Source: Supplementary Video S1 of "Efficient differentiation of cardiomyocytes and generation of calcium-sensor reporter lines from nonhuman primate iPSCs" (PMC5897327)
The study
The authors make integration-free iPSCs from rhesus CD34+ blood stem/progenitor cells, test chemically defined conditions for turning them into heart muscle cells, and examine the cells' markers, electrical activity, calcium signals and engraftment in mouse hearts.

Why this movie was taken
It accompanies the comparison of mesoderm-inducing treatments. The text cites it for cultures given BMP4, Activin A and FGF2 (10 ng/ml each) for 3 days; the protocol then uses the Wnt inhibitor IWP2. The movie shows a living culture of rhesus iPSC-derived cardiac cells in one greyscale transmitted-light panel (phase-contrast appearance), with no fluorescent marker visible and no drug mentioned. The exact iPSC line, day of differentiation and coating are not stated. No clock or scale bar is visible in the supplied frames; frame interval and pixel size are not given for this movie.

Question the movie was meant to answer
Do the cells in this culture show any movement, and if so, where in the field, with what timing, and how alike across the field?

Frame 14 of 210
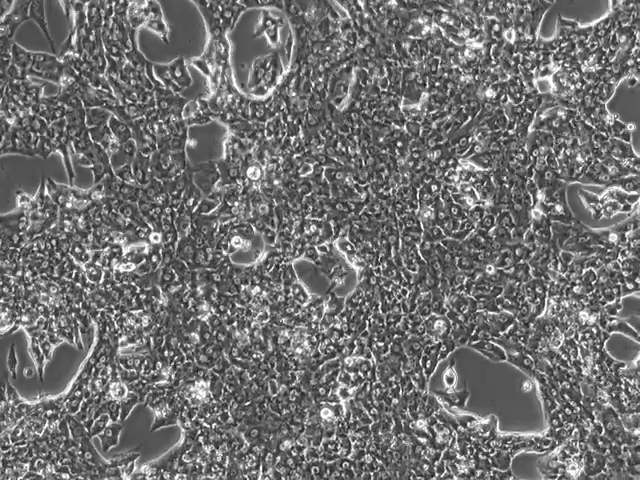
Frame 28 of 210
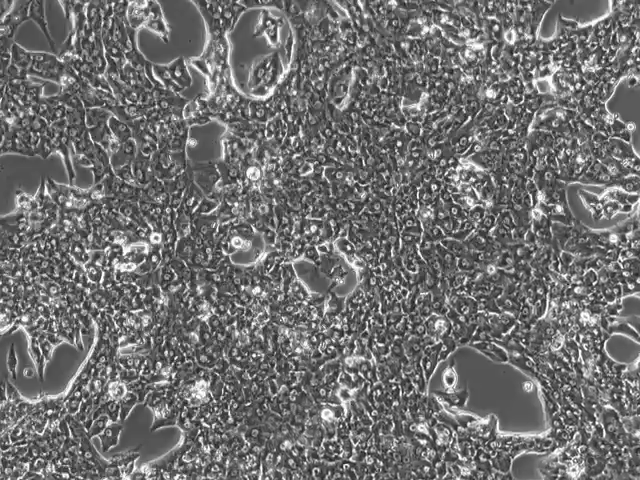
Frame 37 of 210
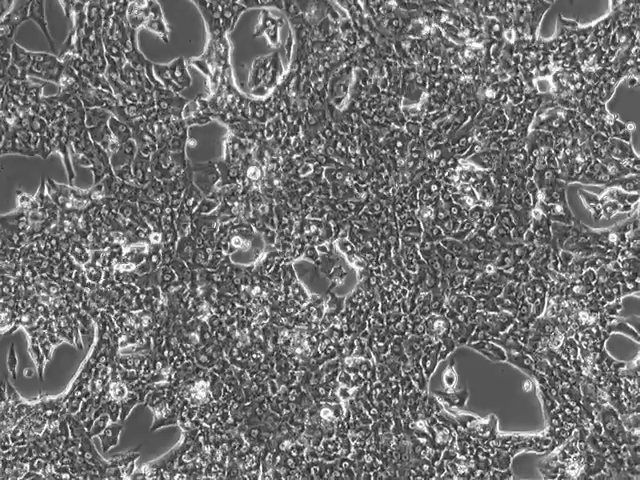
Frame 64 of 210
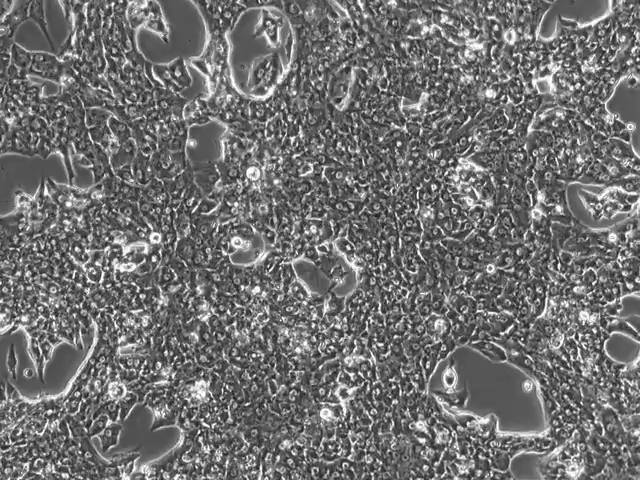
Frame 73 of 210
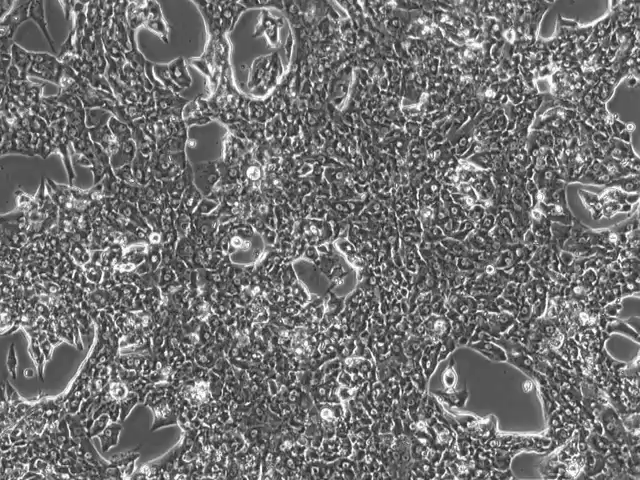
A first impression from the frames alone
Beat intervals are ordered rather than random: they shorten step by step, then a pause resets them (Wenckebach-like group beating). The recorded onsets (5, 28, 45, 66, 82, 108, 129, 145, 170, 190, 206) give intervals of 23, 17, 21, 16, 26, 21, 16, 25, 20 and 16 frames. The last six are two near-identical triplets (26-21-16, 25-20-16), and the first four fall into pairs (23-17, 21-16). No short interval is followed by another short one, and each pause is less than twice the shortest interval. The small round cell's peak displacement gives almost the same series, so onset scoring alone does not produce it. The notes call the rhythm only uneven. Progressive shortening before a pause shorter than two cycles is the known signature of type I (Wenckebach) exit block. By inference, a faster, steadier source outside the field may lose every third or fourth impulse at a weak junction. If so, the triplets imply a source period of about 15-16 frames (63/4 and 61/4). The early pairs would imply about 12-13 frames (40/3 and 37/3), so the source would have to slow or the grouping is wrong. Slow periodic modulation of one pacemaker, or two interacting pacemakers, fits too. Ten intervals sorted after the fact are weak statistics.

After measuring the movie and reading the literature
Monkey heart-cell beats follow an ordered timing rule
In one short movie of a beating sheet of monkey stem-cell-derived heart cells, the eleven beats are uneven but each wait largely predicts the next, although the movie cannot show whether a hidden pacemaker is skipping beats.

A sheet of rhesus iPSC-derived heart muscle contracts eleven times in this movie. The mechanism proposed by the first reader, a pacemaker whose impulses fail at a weak exit, cannot be tested here: no source is in view, no voltage or calcium was recorded, and the frame rate is unknown.

The beat times are sound. Optical flow gives intervals of 23.0, 17.4, 20.7, 16.5, 25.1, 21.7, 16.5, 24.6, 19.6 and 16.6 frames; all four quadrants and a flow-free method agree. Contraction and recoil keep the same time course; only the rest varies.

The claimed order is partly there. The last six intervals form two shortening triplets, but the first four are pairs. Shortening occurs in 6 of 9 steps, which chance can give (p = 0.06-0.14), and three related tests are also non-significant.

A sharper regularity is seen when each interval is set against the next: all nine steps lie near a smooth V (p about 0.001; 0.002 corrected over six statistics). A curve from the first five steps predicts the last four within two frames. Against this, I found the V after looking, leave-one-out prediction is within 1.5 frames in only 5 of 9 steps, and p reaches 0.10 with seven intervals.

Stalled frames are a live rival. Deleting near-identical frames abolishes the V at two of three thresholds. Yet those frames occur only from 17.4 frames after a beat, in 5 of 10 rests, all of them long, and motion fades into them, as in tissue coming to rest.

In 9 of 9 beats tested the wave enters from the lower right and crosses alike, without lengthening delay before pauses. Timing is thus inferred to be set upstream. A constant 15.7-frame source losing three impulses fits all ten intervals, but so do 7.5% of shuffles. Two coupled pacemakers remain possible.

The only other movie, an unmatched calcium-reporter culture, beats regularly (CV 2.7%), and its coarse sampling alone yields an orderly map, a caution for this test.

The source passages, figures and supplementary images opened do not analyse this rhythm. The nearest known case is sinoatrial Wenckebach in a patient; interval maps are known from paced human iPSC spheroids. What is left is one short example in an unpaced rhesus sheet.

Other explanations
1. Chance order in a noisy single pacemaker (about 30%). For: ten intervals; descents, lag-1, lag-3 and no-adjacent-short tests all non-significant (p = 0.06-0.26); map chosen after looking; p up to 0.10 with 7 intervals. Against: corrected p = 0.002 and forward p = 0.0008, though both use the data that suggested the map.
2. Two interacting pacemakers or phase reset (about 25%, inside the 60%). For: such systems give one-variable maps (PMC12900431). Against: 9 of 9 beats share one route, so a second focus must be hidden.
3. Other memory in one pacemaker (about 10%, inside the 60%). Untested.
4. Stalled or inserted frames (about 10%). For: near-identical frames sit in the long rests, and deleting them can abolish the map. Against: they appear only from 17.4 frames after a beat, motion decays into them gradually (0.050, 0.017, 0.011, 0.006 px/frame in the rest after beat 8), and beat shape is invariant. Variation of 16.5-20.7 remains even after the strictest deletion. Video S2 warns that sampling alone can give an orderly map (p = 0.002), but S1 intervals span 8.6 frames, well above timing error.
5. Slow sinusoidal rate modulation (<5%): R2 0.46, p = 0.71.
6. Scoring or wave-direction artefact: excluded by 4 of 4 quadrants and two timing methods.

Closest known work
Nearest: PMC12905712 (opened), sinoatrial Wenckebach on a patient ECG: shortening P-P intervals, then a pause that is not a multiple of the basic cycle. Same grouping rule as the two triplets here; whole heart, and diagnosed by ECG.
PMC12900431 (opened at passages): phase-resetting return maps in paced human iPSC heart spheroids. Same kind of one-variable map; there the stimulus is imposed.
PMC6864514 (opened at passages): pacemaker spheroids driving rat monolayers, source-sink failure; no Wenckebach grouping in the passages.
PMC4452796 (opened at passages): rat monolayers with pauses between faster bursts; no stepwise order in the passages.
PMC6403385 (opened at passages): Poincare plots of human iPSC aggregates, Pearson r -0.02 to 1.00; no V map in the passages.
PMC8802108, PMC8178324, opened at passages: irregularity and CV only. PMC7349583 (opened at passages): rhesus iPSC-cardiomyocytes, beat rate only.
Left as new: only that an unpaced rhesus iPSC sheet shows an ordered interval map, in one movie. Ten title/abstract searches of open papers found no report of this.

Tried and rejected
Stepwise shortening over the whole series (6 of 9 steps, not significant). Lag-3 repetition (p = 0.10-0.12). Sinusoid (p = 0.71). Linear AR(2) memory (R2 0.45). Growing delay inside the field or changed wave origin (0 of 9 beats; residual tilt at most 0.25 frame). Frame stalls: made less likely, not excluded. Constant-source fit as proof of exit block (7.5% of shuffles do as well). One script failed on syntax, rerun as a check.

